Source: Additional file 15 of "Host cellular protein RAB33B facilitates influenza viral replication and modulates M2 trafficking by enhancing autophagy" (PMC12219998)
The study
The authors use canine influenza virus (CIV) as a model influenza A virus and study how its M2 protein, a proton-channel protein with a transmembrane domain, relates to host autophagy, RAB GTPases and membrane trafficking in cultured cells.

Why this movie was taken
It is part of the description of cell lines made to express M2 on demand. HEK293FT cells (human embryonic kidney line) carrying a tetracycline-inducible EGFP-tagged CIV M2 construct, selected with puromycin, were given doxycycline for 48 h to switch on M2-GFP. The cells are alive and unfixed, imaged on a Leica SP8 confocal microscope. Green is M2-GFP, the only channel shown; there is no separate marker for membrane, nucleus or any organelle. The caption mentions no virus infection. One panel, 67 frames. Scale bar 10 µm. The frame interval and total duration are not stated, and no clock is printed in the frames shown.

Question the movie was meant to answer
Where is M2-GFP in living cells, and does its distribution change or move over time?

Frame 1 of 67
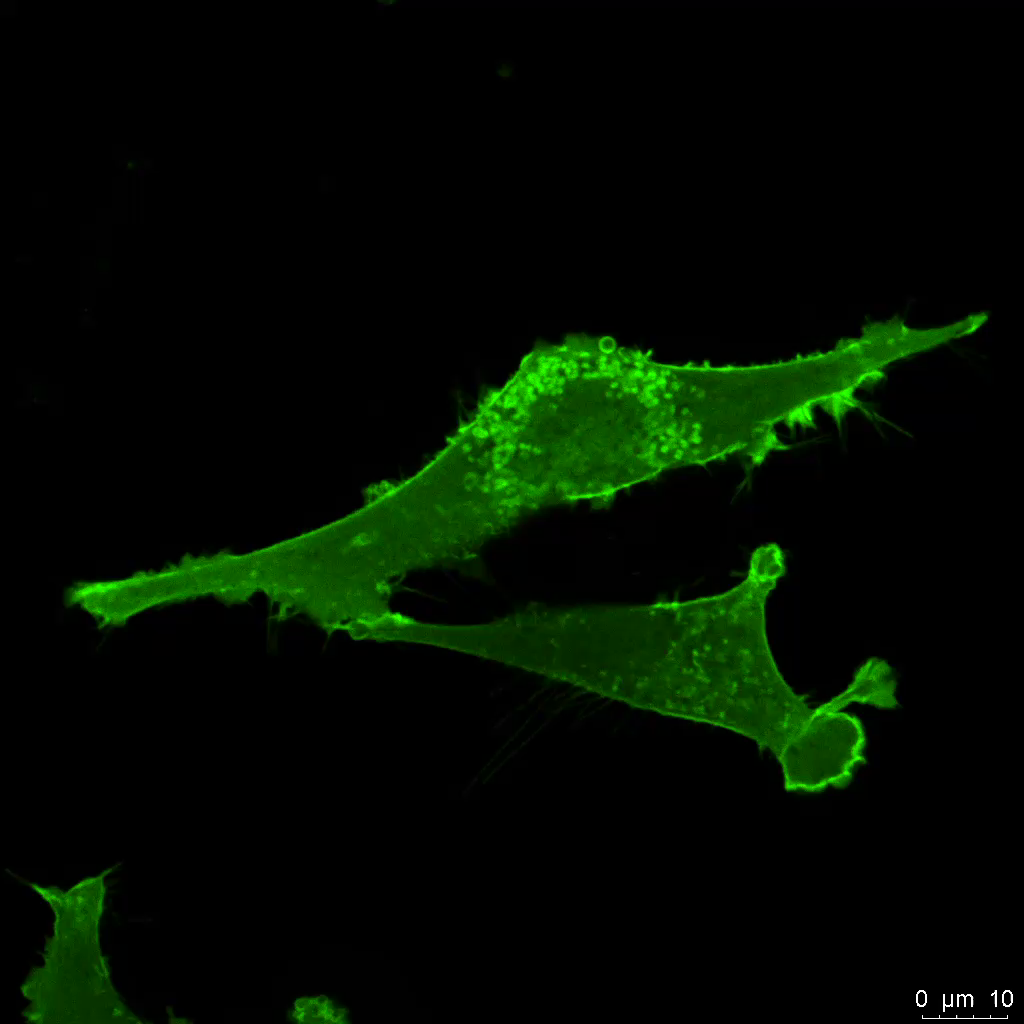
These human kidney cells are making a single influenza protein, M2, without the rest of the virus. M2 forms a tetrameric proton channel. From other work, it travels from the ER through the Golgi to the plasma membrane [PMC5165196], blocks fusion of autophagosomes with lysosomes and draws LC3 to the cell surface [PMC3991421]. The movie asks which membranes hold M2-GFP in living cells, and whether those pools move or exchange.

After 48 h of induction, M2-GFP has already reached the cell surface: it outlines both central cells and extends into their filopodia and fine adhesive fibres. Inside, the cells differ. The upper, spindle-shaped cell packs compartments about 1 µm across around an oval area that is probably the nucleus. The best resolved have bright rims and dimmer centres, which places M2 in vesicle membranes. These are probably swollen endosomes, lysosomes or autophagy-related compartments, but no marker identifies them. A rounder ring, about 2 µm across, sits outside this group on the cell margin, probably a bleb or attached vesicle. The lower cell, about half as bright inside, holds smaller dots and short tubules beside a smooth dark area, probably its nucleus, and ends in a rounded, M2-rimmed protrusion. The diffuse interior signal could be ER, unresolved small vesicles or GFP cleaved from M2. Movement cannot be judged yet.

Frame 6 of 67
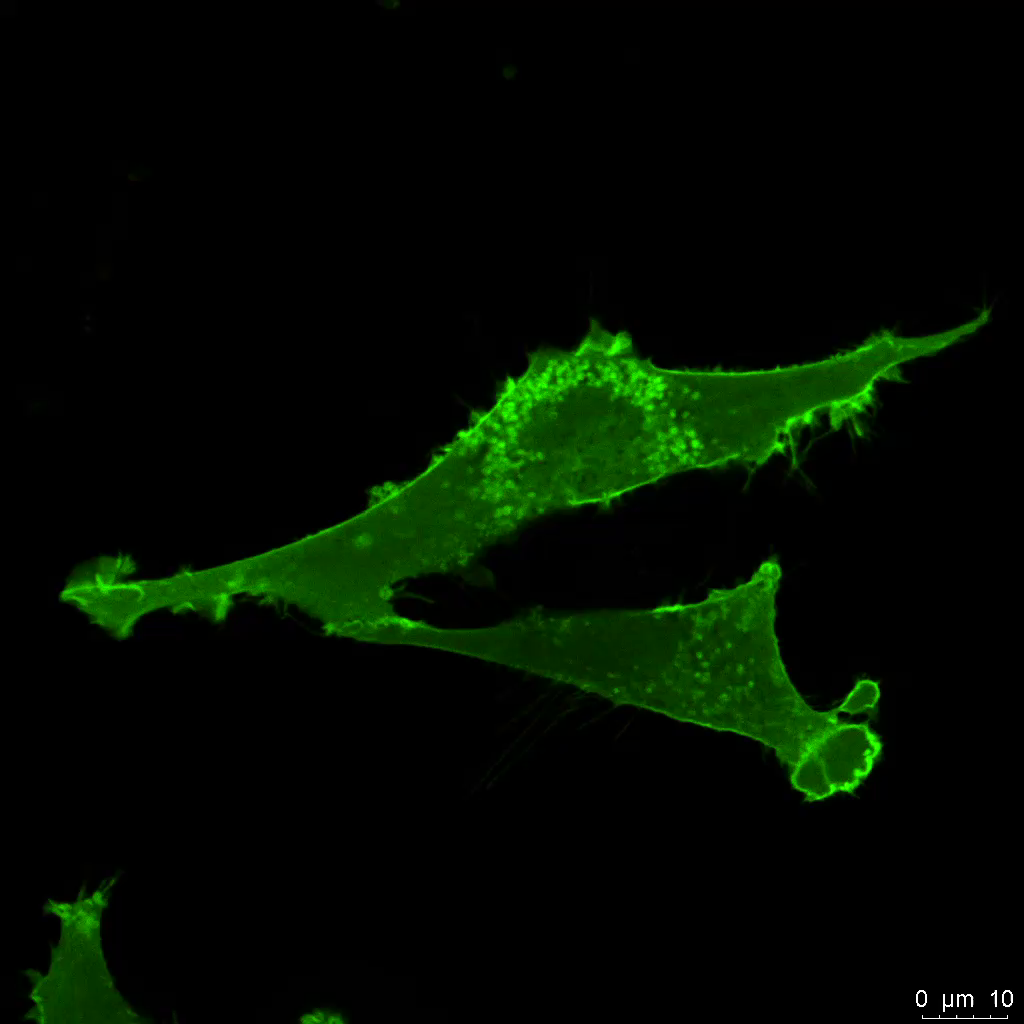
The surface pool of M2 rides along with a plasma membrane that the cells are constantly reshaping, while the internal pool stays largely where it was. The upper cell pushes out a small sheet beside its nuclear region and spreads a ruffled fan at one end, as its opposite tip thins to a spike. The lower cell's stalked fan collapses early into a small rimmed knob and draws closer to the cell body. Its large rounded protrusion later gains a bright line across it, probably a membrane fold or two lobes meeting. Actin assembly and contraction probably drive this, though actin is unlabelled; M2 need not be the cause.

The upper cell's ring-shaped compartments remain crowded around the nucleus, without net dispersal or loss. Their centres look more filled now, but a slight focus shift could explain that. In the lower cell, the dots rearrange between frames, consistent with mobile carriers, but the sampling is too coarse to follow individual ones or show exchange with the surface.

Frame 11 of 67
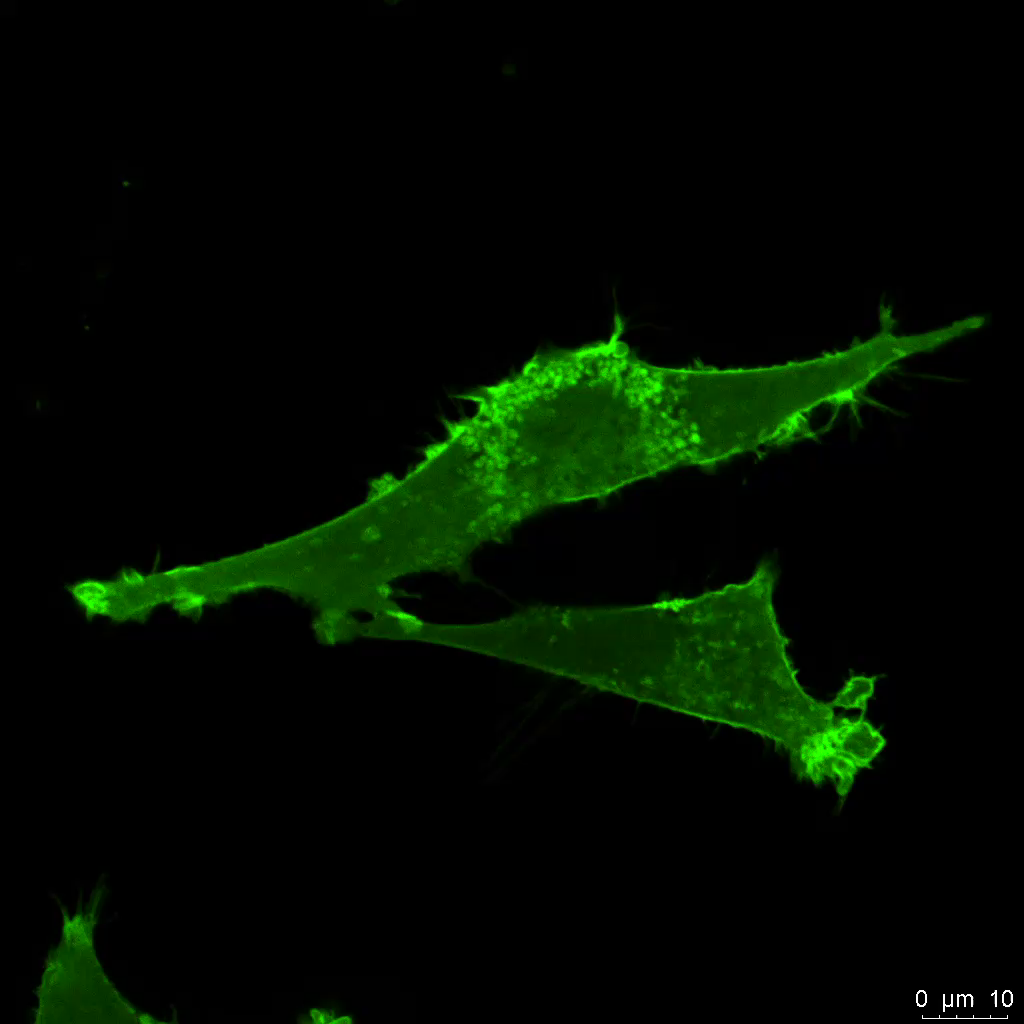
The lower cell's rounded protrusion is collapsing, and its M2-bearing membrane folds up as it shrinks. The single line noted earlier multiplies into several ridges running inward from the rim, then packs into a crumpled mass toward the cell body, leaving one rimmed lobe farther out. This favours membrane folding as the origin of that line. Layers of plasma membrane stacked together would raise M2-GFP signal locally without new delivery, though local trafficking can't be excluded. Contraction or loss of pushing force from actin is a likely cause.

The upper cell withdraws the fan at its far end into a compact, looped knob. The sheet over its nuclear region folds into a bright ridge that rises to a spike, uncovering the 2 µm M2-rimmed ring still in place beside it; the ring outlasts the ruffle and is not made by it. A gap opens where the two cells meet, leaving narrow bridges.

The perinuclear compartments stay clustered, and many show hollow centres again, so their earlier filled look was probably focus. The lower cell's dots look finer and keep rearranging, with no visible transfer to the surface.

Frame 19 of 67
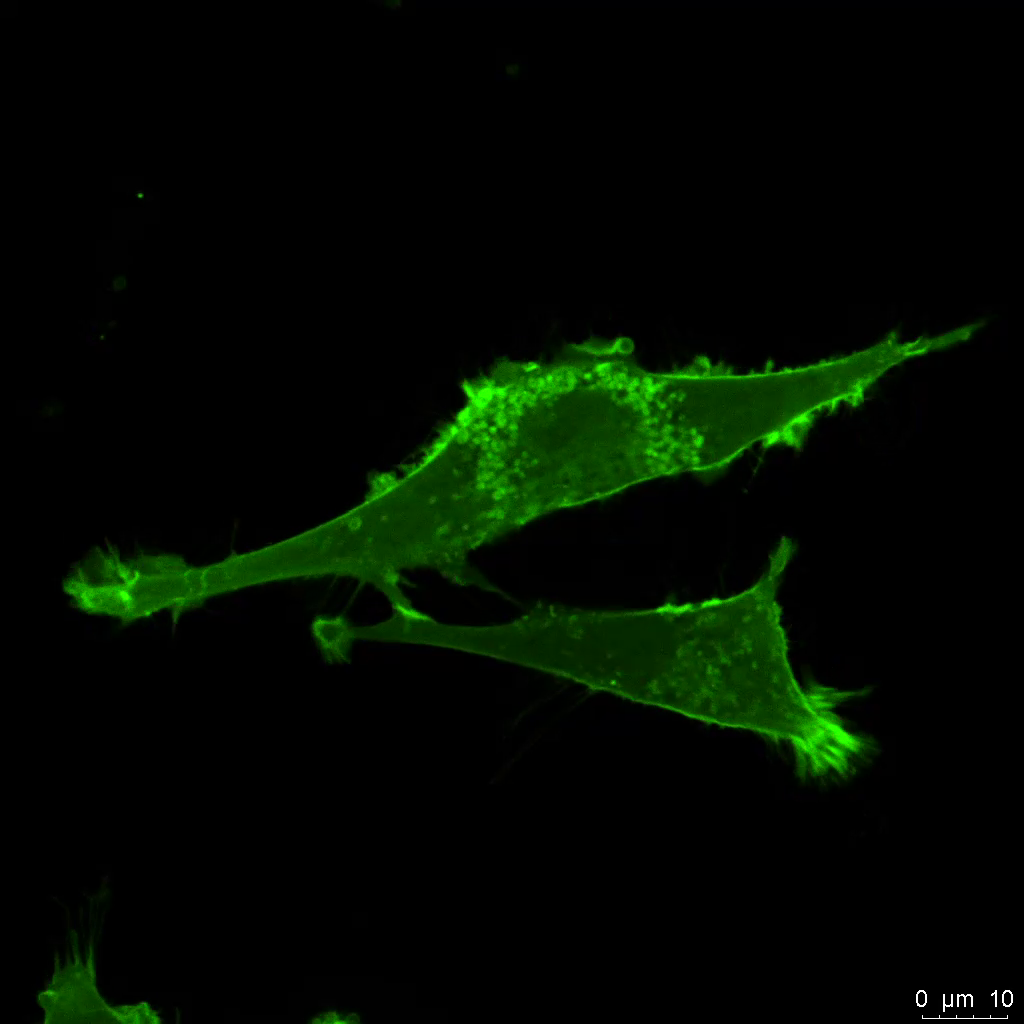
The lower cell keeps the M2-rich membrane of its collapsed protrusion at the surface and repackages it. The crumpled mass first resolves into a cluster of rimmed lobes, then changes more abruptly into a brush of roughly parallel fingers, while the neighbouring stalked knob disappears as a separate lobe. The brush reaches about as far as the lobes did, so this looks more like reorganisation than a new advance. Actin bundles probably support the fingers, although retraction fibres or edge-on folds could look similar.

Protrusion restarts elsewhere: the lower cell extends a narrow process from its upper corner, and the upper cell reopens its compact end knob into a ruffled, spiky fan. The lower cell's tail tip pulls clear of the upper cell, leaving thin strands. Above the nuclear region, the M2-rimmed ring keeps its round outline and 2 µm width while sheets form and fold against it, so a closed bleb or attached vesicle now fits better than a curled ruffle.

The perinuclear compartments stay clustered despite all this, suggesting that they are held independently of edge remodelling. No exchange with the surface is resolved.

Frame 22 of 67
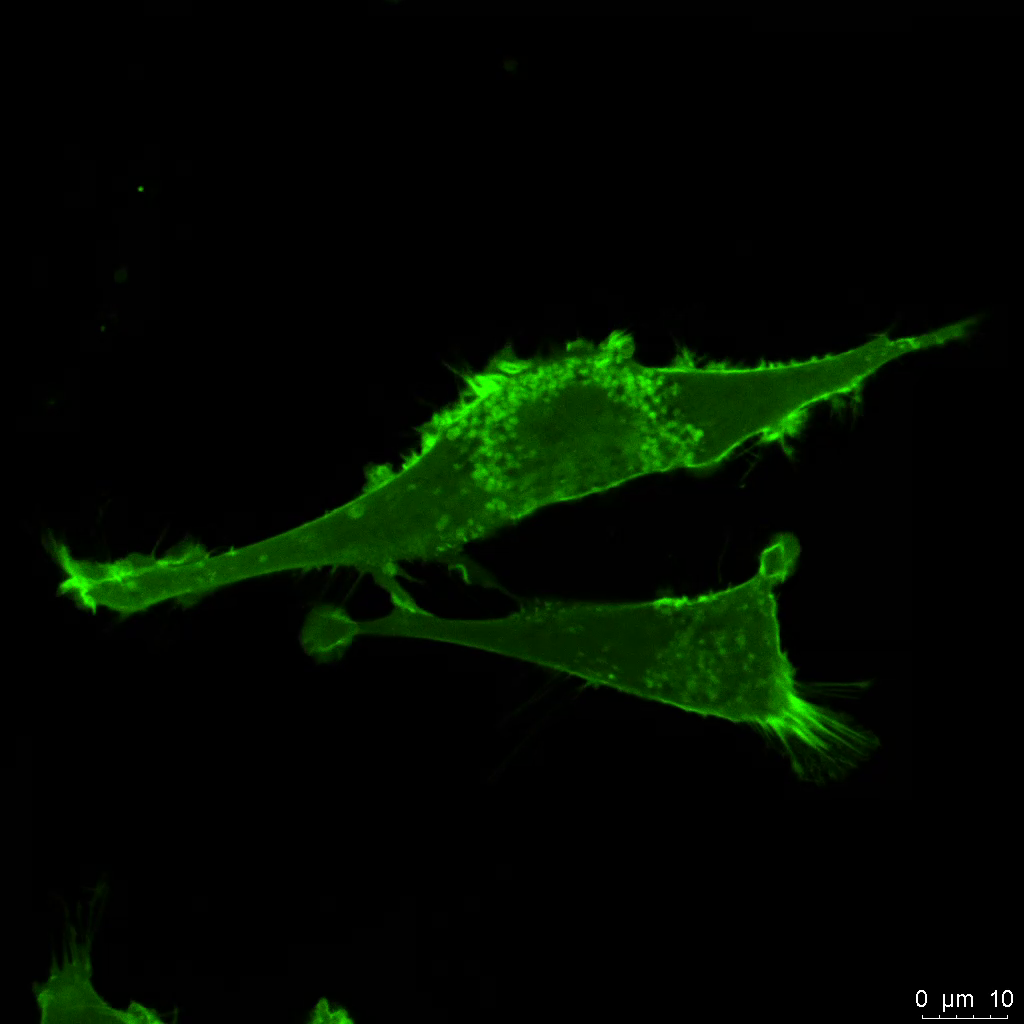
The lower cell draws its corner back from the brush of M2-bearing fingers. The dense base shifts toward the cell body while the tips stay nearly in place, so the fingers become longer, thinner and more splayed, with faint membrane between some of them. This strengthens the case for retraction fibres: membrane held by adhesions as the margin contracts. Actin ribs in a thin sheet remain possible.

Meanwhile, the same cell spreads membrane at its other two corners. Its narrow process widens stepwise into a lobe whose bright, closed inner outline is probably a thick core ringed by a thin, dimmer membrane skirt. The tail knob likewise spreads a dim skirt around its core, reaching about 6 µm across; a thin sheet holds less M2-bearing membrane in the optical section, which could explain the dimming. The upper cell folds its end fan into a narrower, spiky ridge, and ruffles crowd around its surface ring.

The perinuclear compartments remain clustered, with only local jostling, and the lower cell's dots keep rearranging. Surface M2 therefore continues to follow membrane shape, with no visible transfer from inside.

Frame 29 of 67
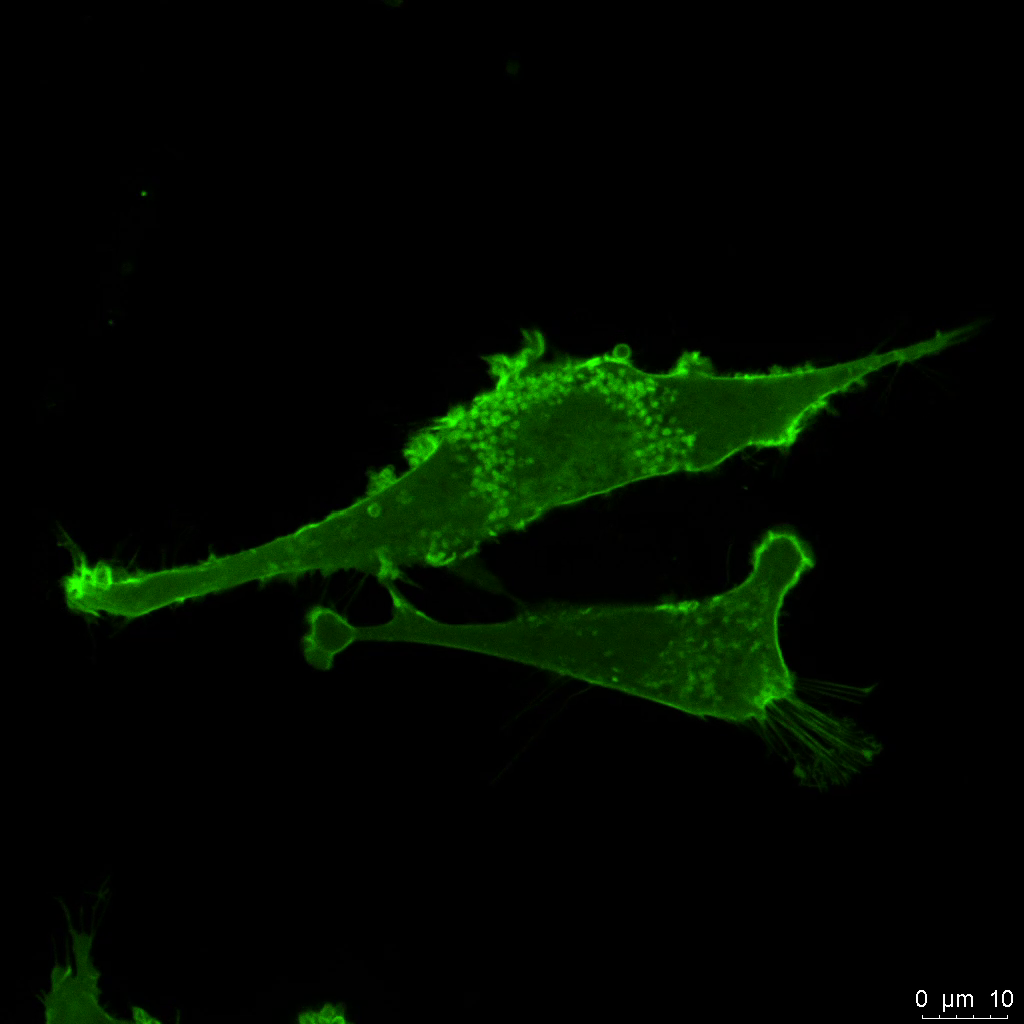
Both cells withdraw from one place while holding or building another. The lower cell shifts its protrusive activity from the withdrawn corner to the opposite one: the rimmed lobe steadily enlarges and its neck widens until cytoplasm fills a broad process continuous with the cell body, while the edge between the two corners bows inward, as expected of a margin under tension between anchored points. At the withdrawn corner, the M2-rich base dims and contracts while the fingers thin out with their tips held in place, further supporting adhesion-anchored retraction fibres. The tail knob turns angular, then its skirt forms a second lobe.

The upper cell pulls in the broad process on the far side of its nucleus: the thick cytoplasm retreats about 4 µm and leaves a thin tail, probably through contraction or weakened adhesion. Its opposite end fan compacts into loops, and a tall, curling ruffle rises near the nucleus.

Its perinuclear compartments stay clustered. One isolated M2-rimmed ring in its arm moves about 2 µm toward the nucleus, so single vesicles do travel. The lower cell's dots keep rearranging, but no delivery to the growing process is resolved.

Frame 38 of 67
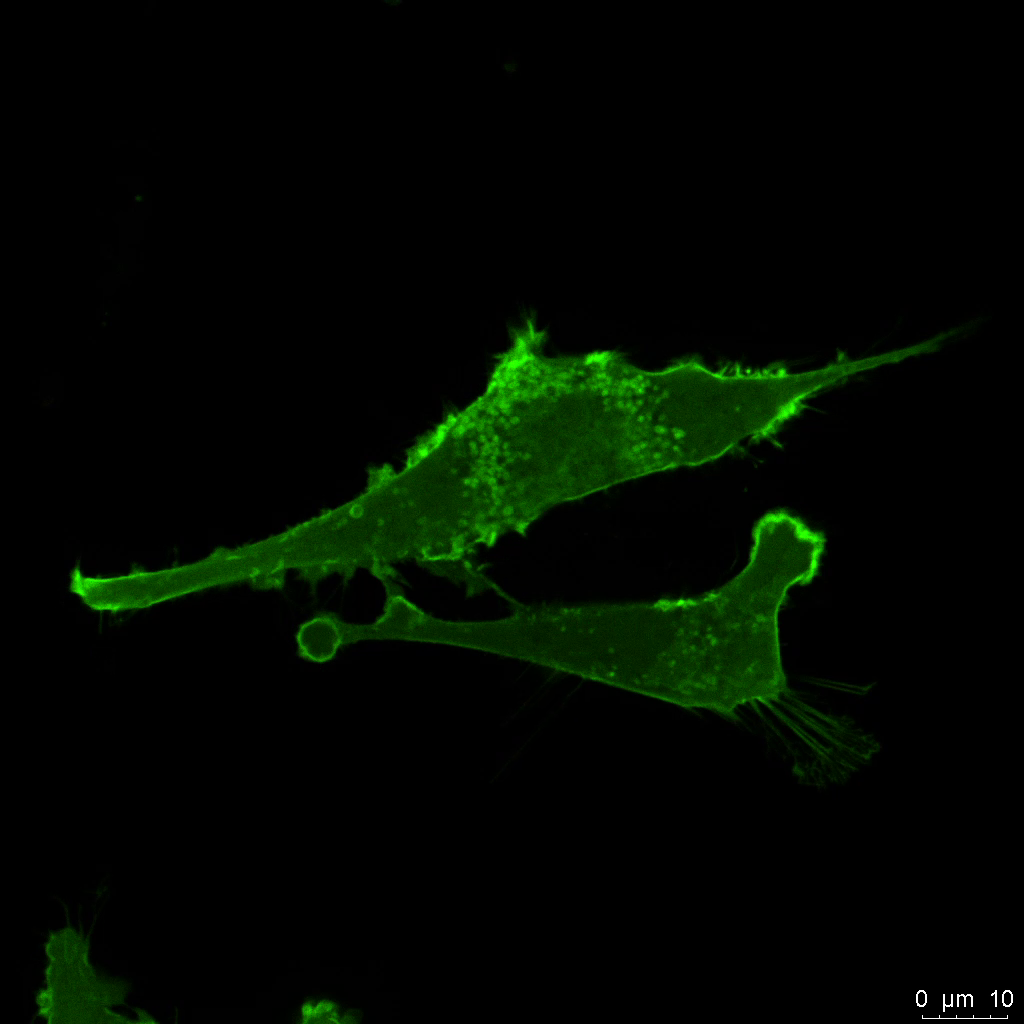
The lower cell keeps investing in its new process while the abandoned corner settles. The process tip advances about 2 µm and broadens, and its M2-rich rim becomes thick and scalloped, probably because ruffles stack membrane there. At the old corner, the bright base gradually smooths into a plain taut margin, as if its folds were being absorbed or internalised, yet the finger tips stay anchored. The tail's two lobes merge early into one nearly spherical, rimmed knob, suggesting membrane rounding up where adhesion or actin support is weak.

The upper cell reduces its looped end knob to a blunt tip, collapses its tall ruffle and then sends up a spiky tuft. Its 2 µm surface ring slides about 3 µm along the margin late on, dims while still round and closed, then vanishes. That looks more like a sphere lifting out of the focal plane, perhaps released, than a fold being flattened, but detachment is not proven. A thin sheet spreads toward the lower cell.

The perinuclear compartments stay clustered, those on the far side shifting about 1 µm inward. The isolated ring in the arm moves back about 2 µm toward the tip, reversing its earlier path, so this is back-and-forth movement rather than steady export. The lower cell's dots keep rearranging.

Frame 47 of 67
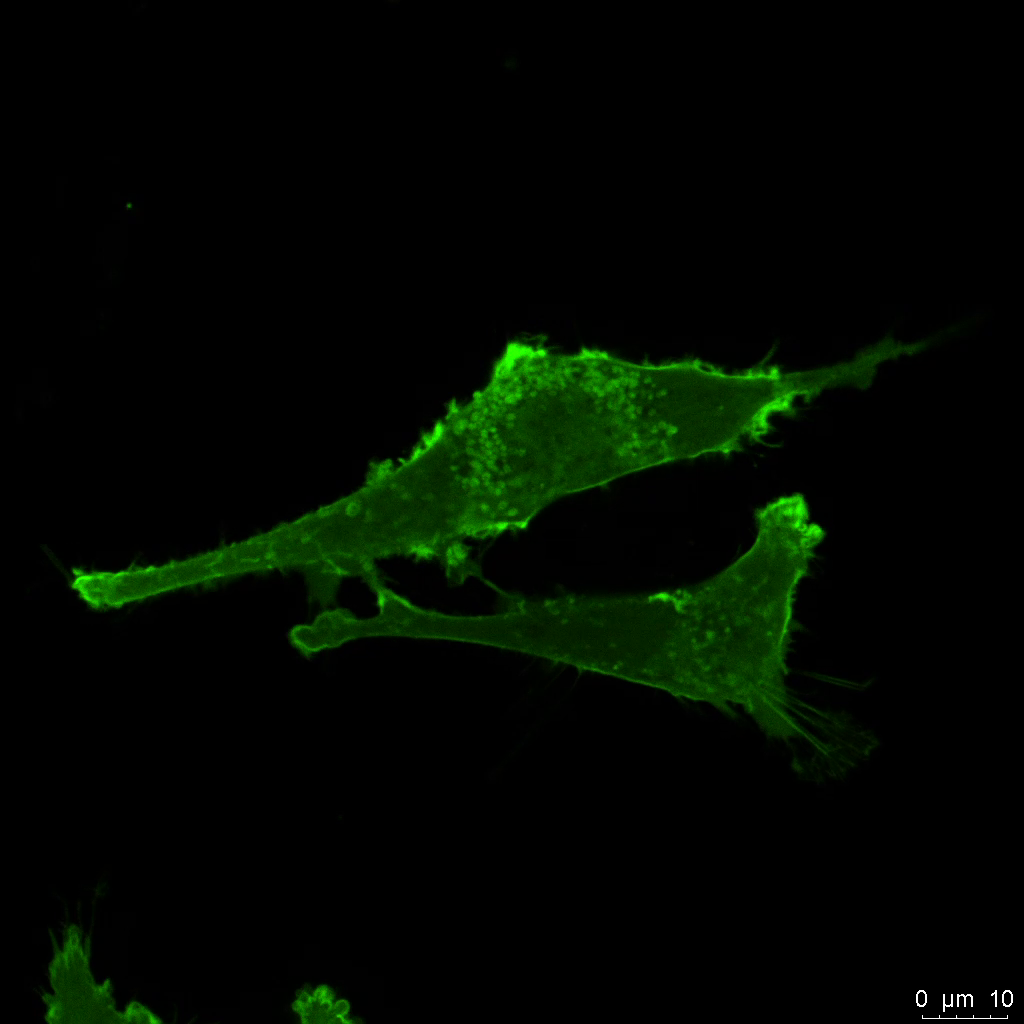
The lower cell re-invades the corner it had withdrawn from. Late in the interval, a dim sheet of M2-bearing membrane advances about 4 µm between the bases of the anchored fibres, showing that the corner was not permanently abandoned. Retraction fibres may guide this re-spreading, as they do for daughter cells after mitosis [PMC7614879]. The opposite process keeps widening at its base, while its smooth, scalloped rim crumples into small folded lobes with little tip advance. The tail's spherical knob deforms into an elongated, two-lobed end, so its rounding was reversible.

The upper cell extends a second dim sheet from its arm until it meets the lower cell's tail, restoring broad contact where only strands remained; the knob deforms as they meet, perhaps because of it. Short M2-rich ridges begin to appear over the same arm. The tuft leans over and collapses into a bright ridge, and the thin far tail broadens into a faint sheet.

The perinuclear compartments remain clustered, the far-side group creeping another 1 µm inward. The isolated ring in the arm only swings about 1 µm back and forth. The lower cell's dots keep rearranging, with no resolved transfer to the surface.

